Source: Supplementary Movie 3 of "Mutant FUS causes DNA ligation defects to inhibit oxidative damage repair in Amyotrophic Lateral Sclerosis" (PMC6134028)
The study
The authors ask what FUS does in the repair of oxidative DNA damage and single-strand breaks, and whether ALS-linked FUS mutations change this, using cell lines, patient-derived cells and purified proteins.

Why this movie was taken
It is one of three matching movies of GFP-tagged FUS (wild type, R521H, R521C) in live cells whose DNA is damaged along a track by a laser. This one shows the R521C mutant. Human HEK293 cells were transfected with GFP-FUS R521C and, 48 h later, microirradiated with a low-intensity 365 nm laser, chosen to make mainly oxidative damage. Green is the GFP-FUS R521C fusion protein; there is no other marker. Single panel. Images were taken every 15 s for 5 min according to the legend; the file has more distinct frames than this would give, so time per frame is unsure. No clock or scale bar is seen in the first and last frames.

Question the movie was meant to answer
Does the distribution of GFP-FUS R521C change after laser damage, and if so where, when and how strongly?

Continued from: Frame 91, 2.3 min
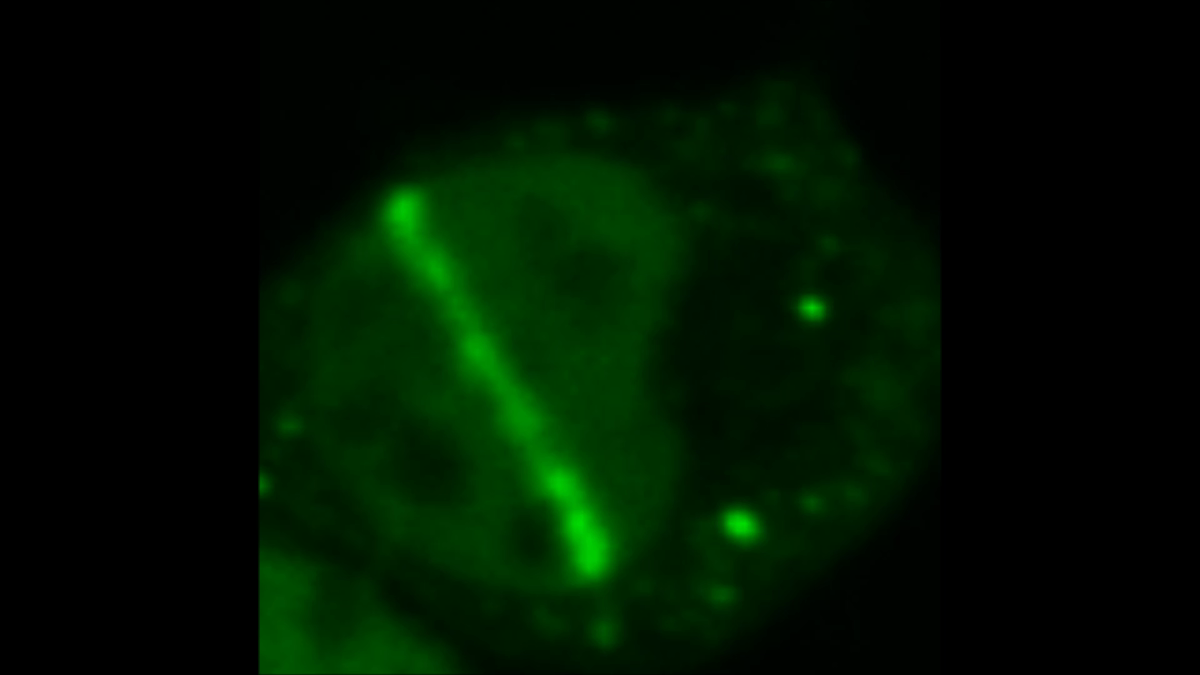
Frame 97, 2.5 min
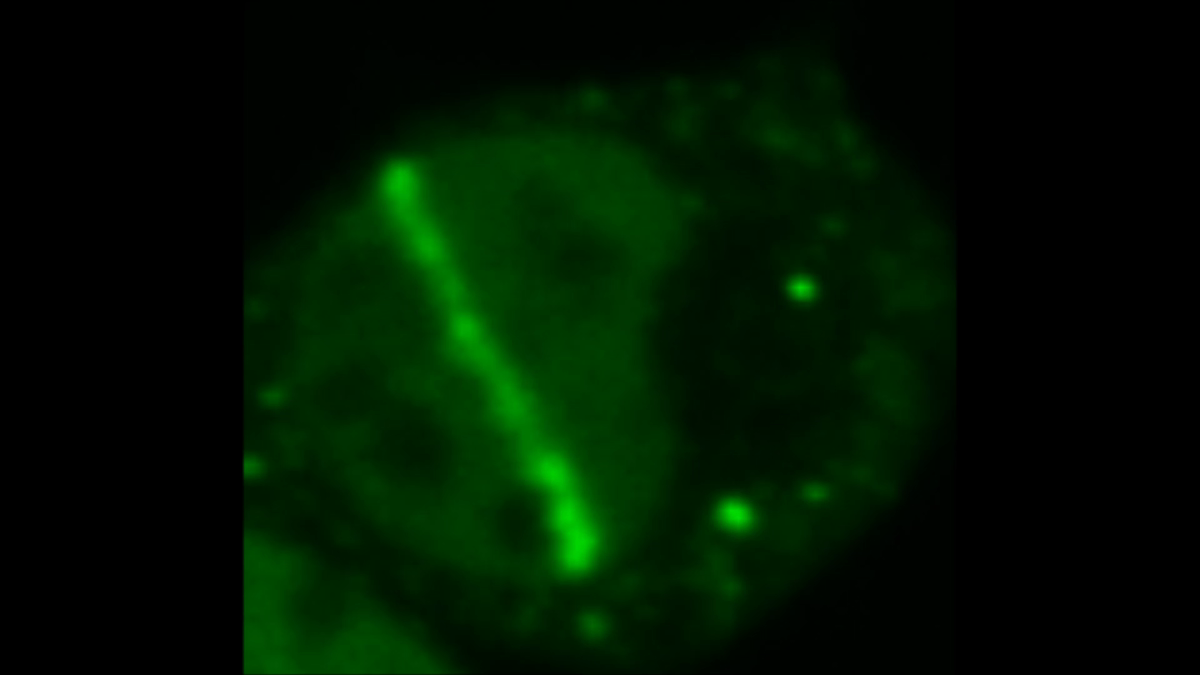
GFP-FUS R521C remains bound along the damaged DNA at about the same overall level, so the plateau continues, with capture and release probably still balanced. The lower end beside the probable nucleolus stays strongest, and the upper end dimmed slightly. A similar dip at 1.9 min reversed in the next step, so this is more likely a small change in focus than mutant protein leaving repaired lesions. The nucleoplasm did not brighten, as it might if much FUS were being released.

A small bright patch in the upper middle of the track stands out a little more, but it was already present and kept its place relative to the nucleus. This fits a fixed site with more lesions or poly(ADP-ribose), rather than a newly formed droplet.

The two main cytoplasmic foci persist. The granule beyond the track's lower end became rounder while a neighbouring one faded, a mixed change that again gives no sign of delivery to the damage.

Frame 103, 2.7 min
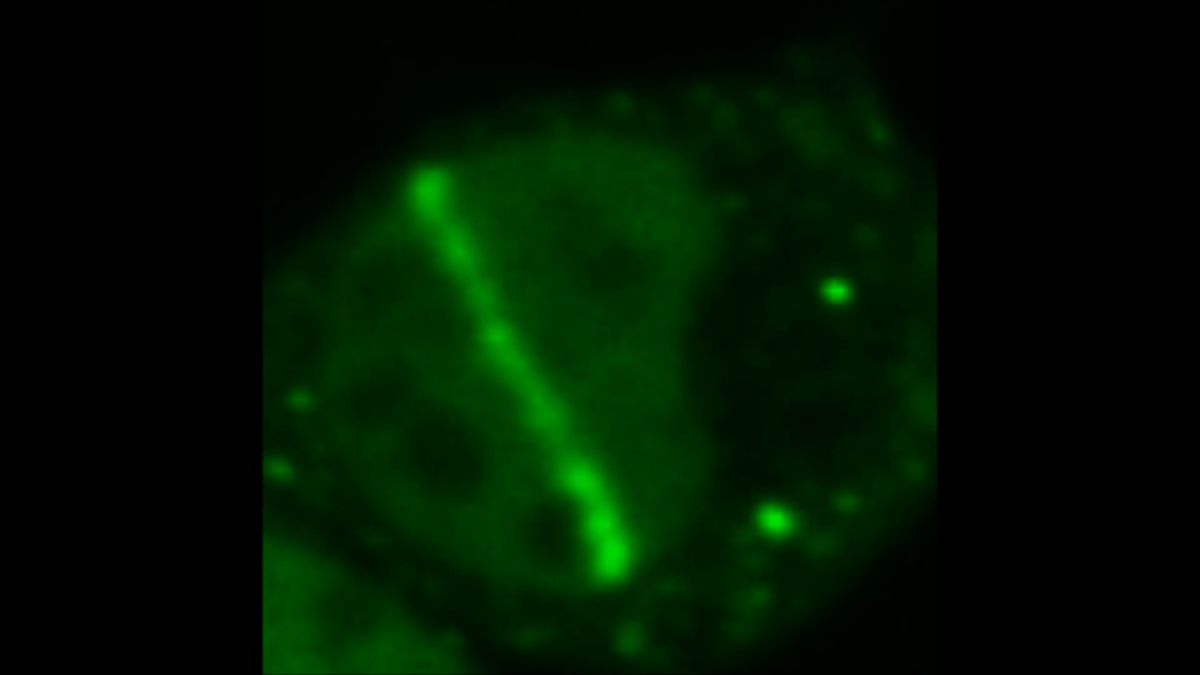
GFP-FUS R521C stays concentrated on the damaged DNA, but the upper half of the track is slightly weaker while the stretch beside the lower probable nucleolus holds its brightness. The upper end has not recovered from its dip at 2.5 min, so my reading of that dip as a passing focus change is less secure. Mutant FUS may be starting to leave that part as poly(ADP-ribose) is degraded, which in other work limits how long FUS stays at breaks. However, the nucleoplasm also looks marginally dimmer rather than brighter, so mild bleaching or a tilt in focus remains at least as likely. The lower track still shows capture and release near balance.

The band has not widened, and its bright patches keep their places, which still fits binding sites fixed in chromatin. The two main cytoplasmic foci persist. The granules beside the large focus and beyond the track's lower end faded without any gain in the nearby track, so delivery from them remains unsupported.

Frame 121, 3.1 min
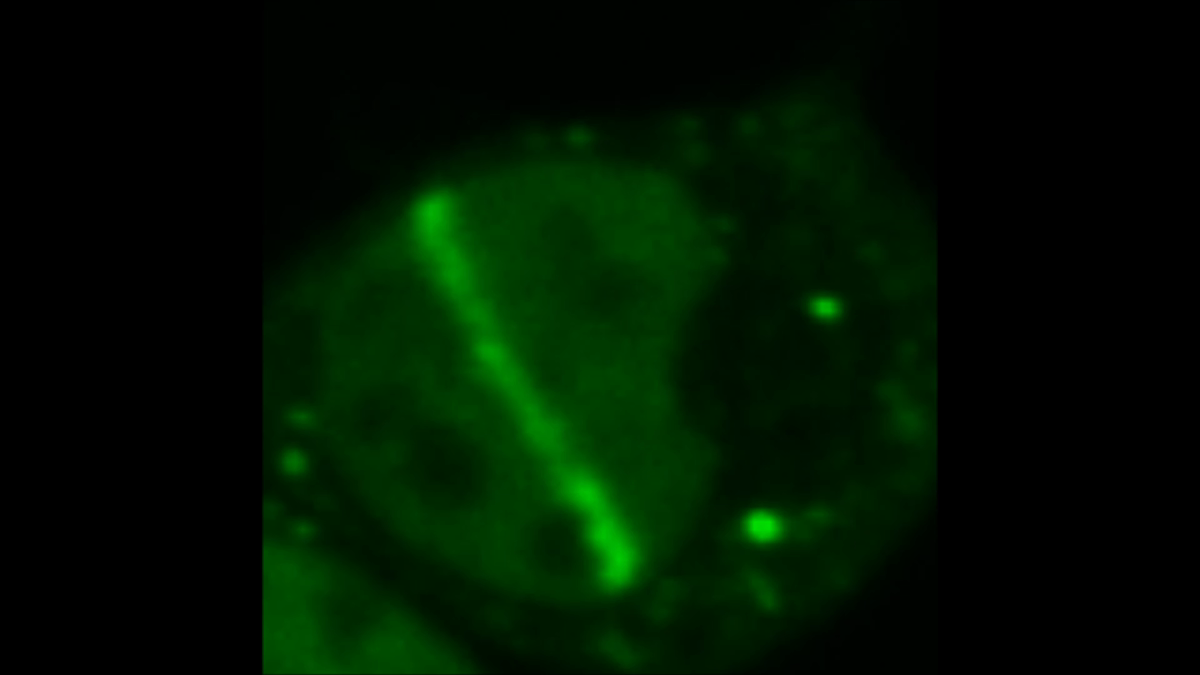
GFP-FUS R521C is still held along the whole damage track, but its lead over the nucleoplasm has narrowed slightly. The stretch beside the lower probable nucleolus, which had been holding steady, now dims gradually along with the upper end. This modestly strengthens the idea that release is beginning to exceed capture, perhaps as poly(ADP-ribose) is degraded. The nucleoplasm looks marginally brighter, as returning protein would make it, but the neighbouring cell brightened too, so a change in focus or illumination could explain that rise.

A focal change is plausible because the indentation on the cytoplasmic side of the nucleus deepened and its corners sharpened, although the nucleus could also be deforming. The band has not spread, and its bright patches keep their places, so the remaining FUS is still confined near the lesions.

The large cytoplasmic focus stays bright, while peripheral granules appear, fade or stretch individually. None shows a link to the track's weakening.

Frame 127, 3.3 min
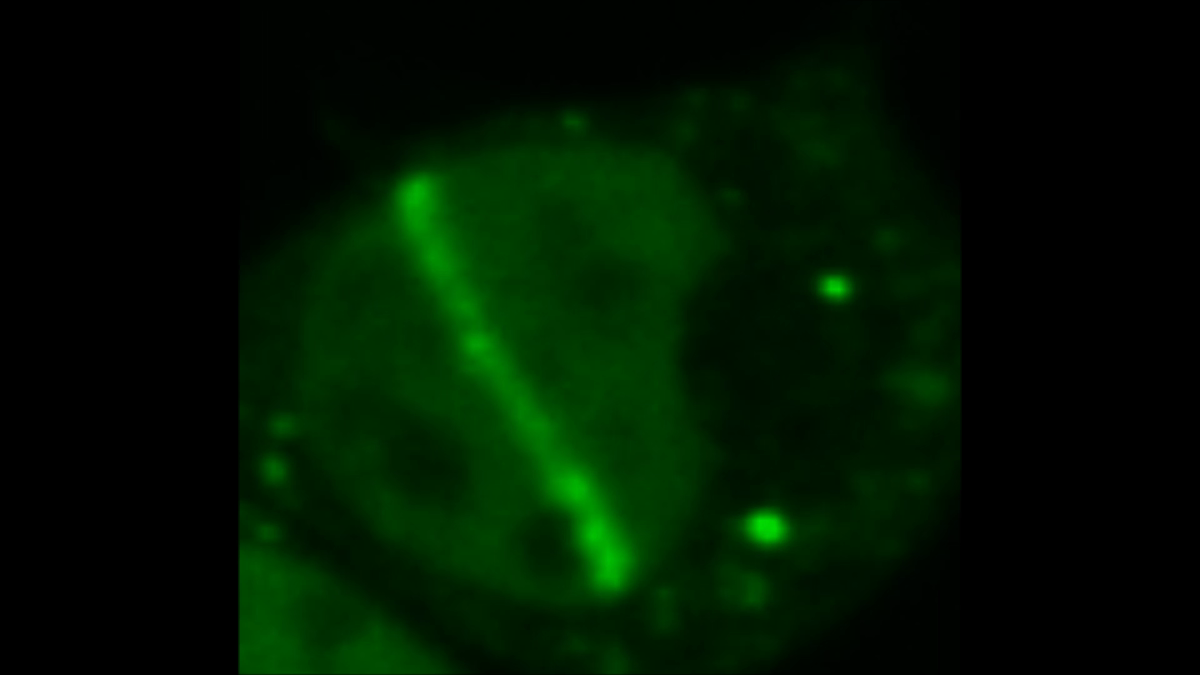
GFP-FUS R521C remains bound along the whole damage track, but the weakening seen at 3.1 min continues at about the same pace. The excess over the nucleoplasm fell by roughly another 6% in this one image, through the middle and along the stretch beside the lower probable nucleolus, while the nucleoplasm stayed level. Release is therefore still exceeding capture, slowly and steadily, probably because poly(ADP-ribose) is being degraded. In other work, blocking its removal with a PARG inhibitor keeps FUS at damage sites longer (PMC5780468).

The patch in the upper middle of the track stands out more sharply but keeps its place, which still fits a fixed cluster of binding sites. The track has not spread into neighbouring chromatin; its greater length comes with enlargement of the whole image.

The lower corner of the nuclear indentation softened again, so focus did shift, but such a shift would not by itself produce a loss that runs on evenly from image to image. The two main cytoplasmic foci persist, while the streak below the large one now looks rounder and its small neighbour faded, with no matching gain at the track.

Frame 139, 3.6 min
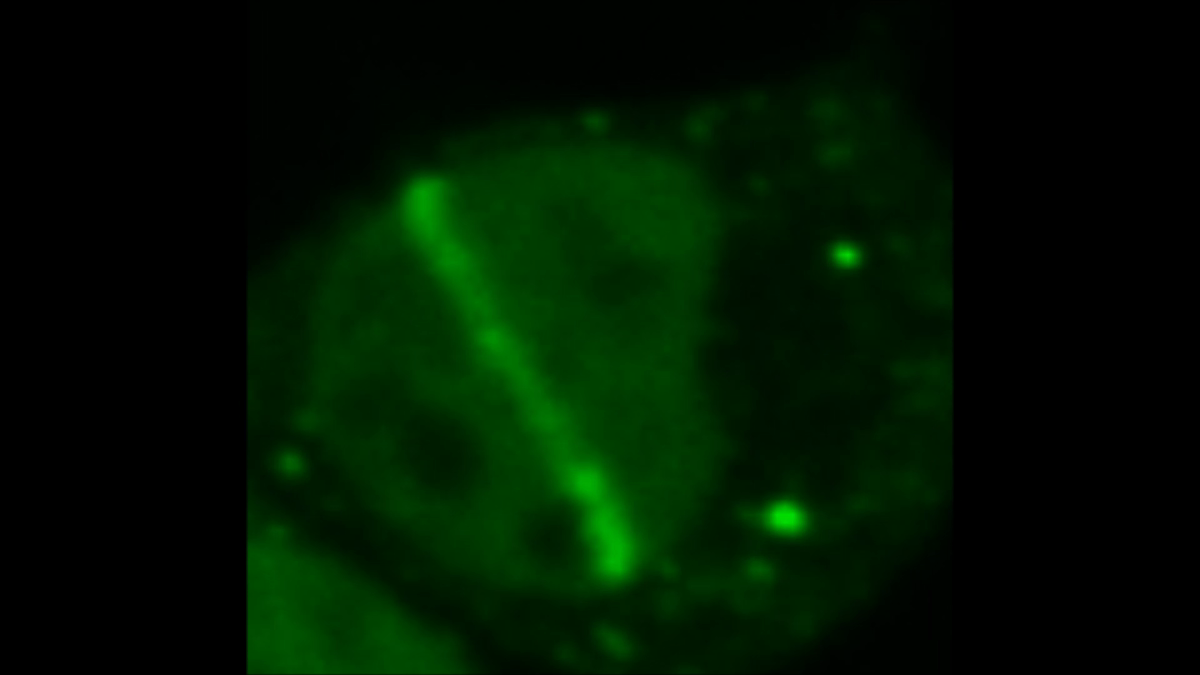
GFP-FUS R521C still marks the whole damage track, but its excess over the nucleoplasm drops by about another tenth. The upper end, the stretch between the two bright patches and the lower end all dimmed in small steps, while the nucleoplasm rose by a few percent and the large cytoplasmic focus stayed about as bright. General bleaching or dimmer illumination should have lowered those as well, so slow net release back to the nucleoplasm is the likelier cause, probably as poly(ADP-ribose) is removed. Recruitment took well under a minute to become obvious, so the loss is far slower than the gain.

Focus remains a rival explanation: the indentation on the cytoplasmic side of the nucleus flattened and its upper corner rounded off, although the nucleus itself could be deforming. The band has not spread, and its patches keep their places, so the retained FUS is still confined near the lesions.

Small granules faded or elongated individually, and the large focus gained a faint tail, with no corresponding gain at the track.

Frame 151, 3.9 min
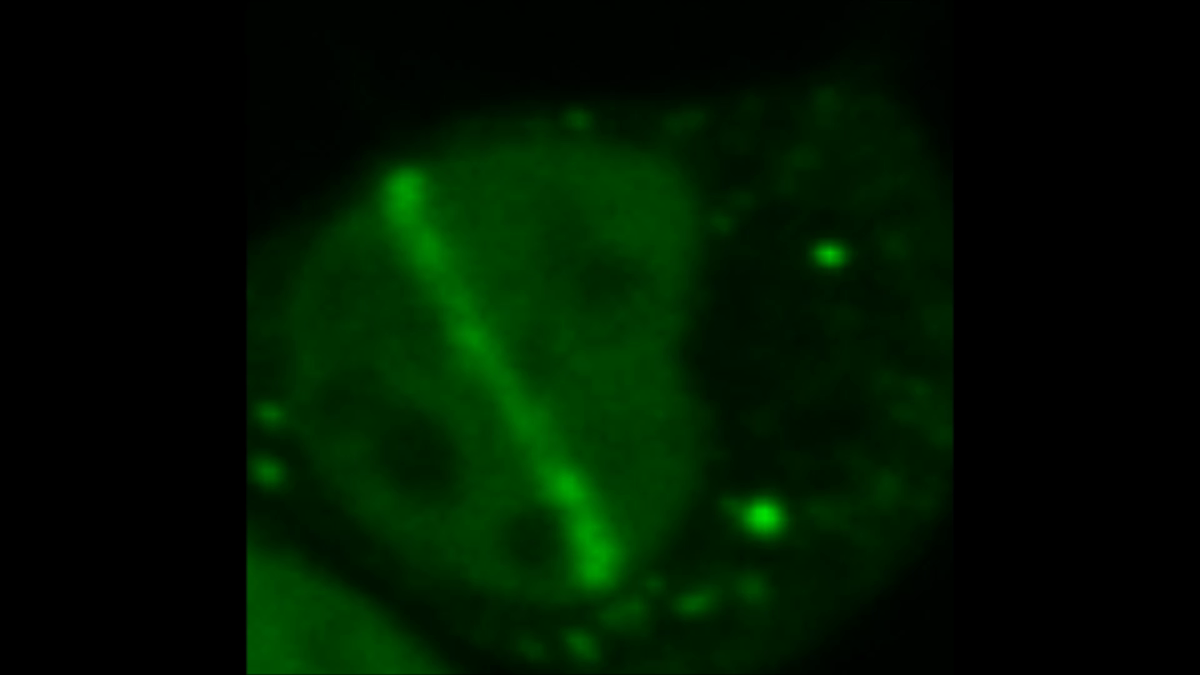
GFP-FUS R521C still marks the whole damage track, but its lead over the nucleoplasm has shrunk a little more. The upper end, both patches and the stretch beside the lower probable nucleolus have all dimmed slightly, while the nucleoplasm is steady or marginally brighter. The nuclear indentation flattened at 3.6 min has returned, so that change was probably focal rather than lasting deformation. The track did not recover with it, which makes slow net release more likely, probably as poly(ADP-ribose) is removed, though a different tilt in focus remains possible. Most of the captured protein is still there, with no spread into neighbouring chromatin.

In the cytoplasm, several granules came into view just below the track's lower end, first as faint spots and then brighter and partly elongated, and another brightened at the opposite nuclear margin. Their appearance at two separate places fits granules entering the optical section better than FUS leaving the track to form them.

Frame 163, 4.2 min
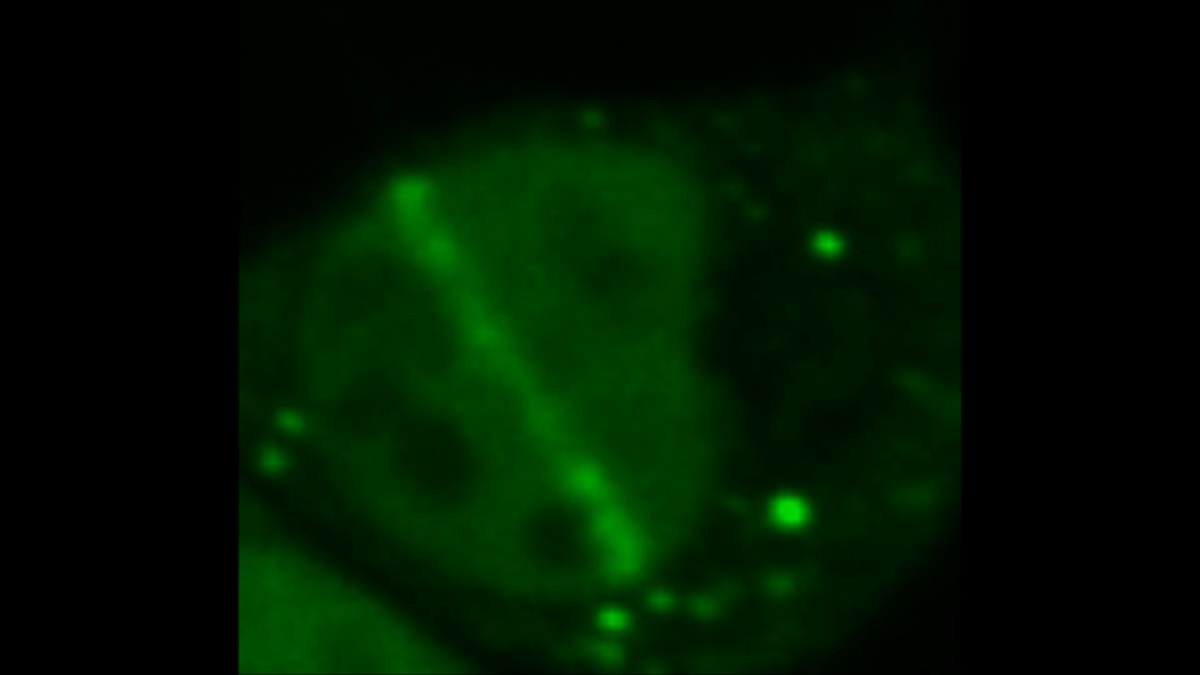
GFP-FUS R521C continues to loosen its hold on the damaged DNA. The track dimmed in small steps from end to end, most clearly at its upper end and through the middle, while the nucleoplasm stayed about level and the large cytoplasmic focus remained at least as bright. Uniform bleaching should have lowered those too, so slow net release, probably as poly(ADP-ribose) is removed, now has more support. It does not show that the lesions are repaired. The cytoplasmic side of the nucleus looks softer in the latest step, so focus may exaggerate the loss. Much of the captured mutant protein remains, strongest beside the lower probable nucleolus, without clear spread into neighbouring chromatin.

The large focus separated from its faint tail, and a bright granule emerged just outside the nucleus below the track in a single step. That abruptness fits movement into the optical section better than gradual growth from FUS released by the track.

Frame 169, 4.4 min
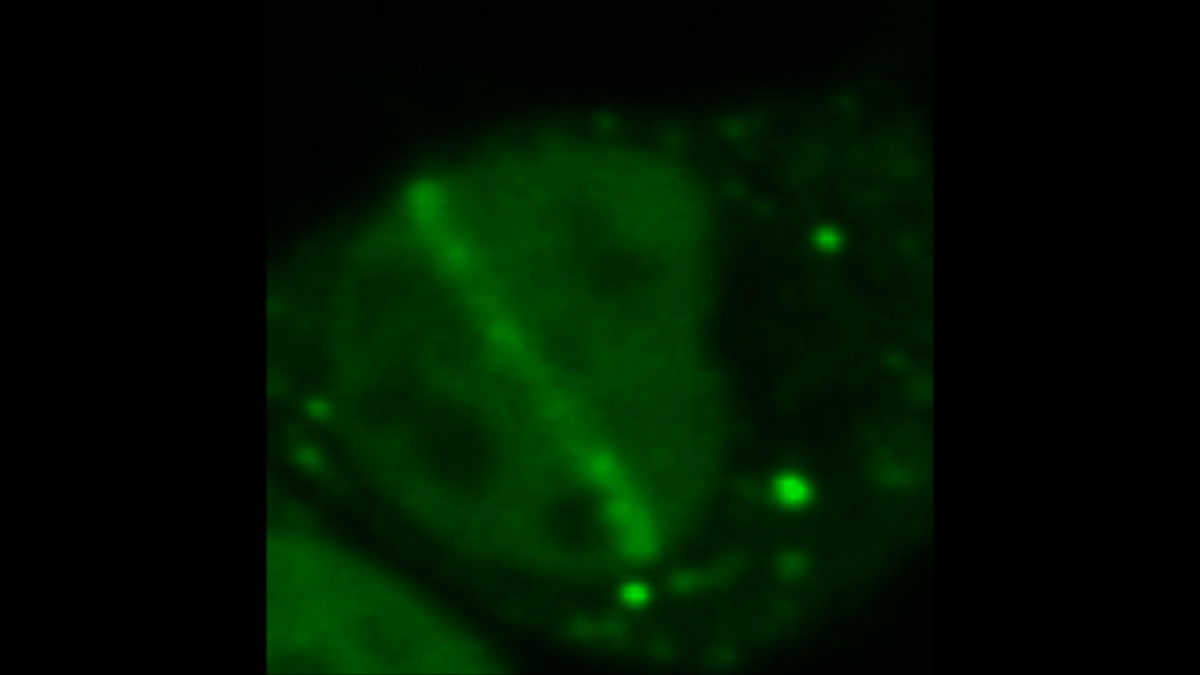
GFP-FUS R521C remains on the damage track, but the hold loosens slightly further. The bright patch beside the lower probable nucleolus, the strongest stretch until now, has dimmed, and the upper end may have slipped a little, while the nucleoplasm stays about level. The cytoplasmic side of the nucleus is crisper again, yet the track did not recover with it, so the soft focus I suspected at 4.2 min does not seem to account for the whole loss. Slow net release, probably as poly(ADP-ribose) is removed, remains the better reading, though this is a single small step. The band looks narrower mainly because the whole image shrank.

The granule just outside the track's lower end became brighter and rounder, its small neighbour vanished, and the next one stretched into a streak. These granules may be drifting through the optical section; fusion is possible, but no merger is visible, and nothing links them to protein leaving the track.

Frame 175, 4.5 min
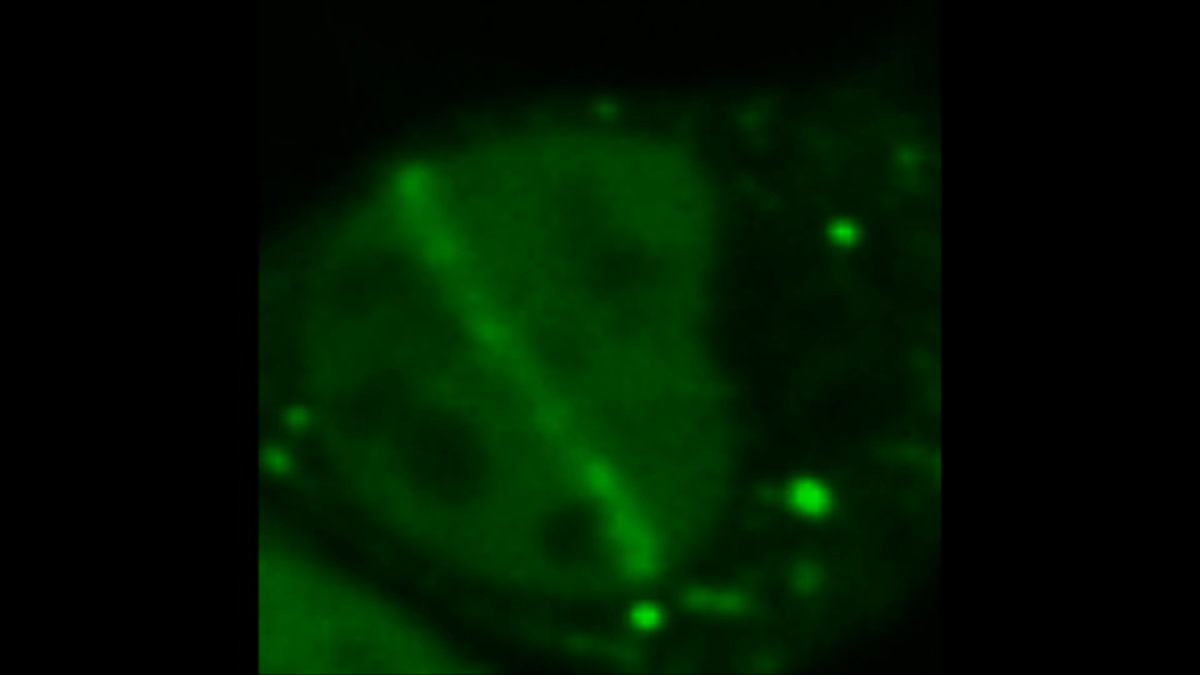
GFP-FUS R521C still lines the whole damage track and slips only a little further, by a few percent at the upper end, in the middle and beside the lower probable nucleolus alike, while the nucleoplasm is about level. Mutant FUS is probably still leaving slowly as poly(ADP-ribose) is removed. The lower stretch remains the brightest because it captured the most protein, not because it is clearly releasing it more slowly. Focus shifted too: the upper track looks blurred and the outline on the cytoplasmic side of the nucleus changed, so the softer look of the upper half in this step is not good evidence for faster release there. The track's broader look comes mainly from image enlargement and blur, not spread into undamaged chromatin.

The large cytoplasmic focus remains bright but slightly elongated, and the streak beyond the track's lower end became a brighter, more compact rod, while some peripheral granules faded and another appeared. Such mixed changes fit granules moving through the optical section, and the rod's gain cannot be traced to FUS lost from the track.

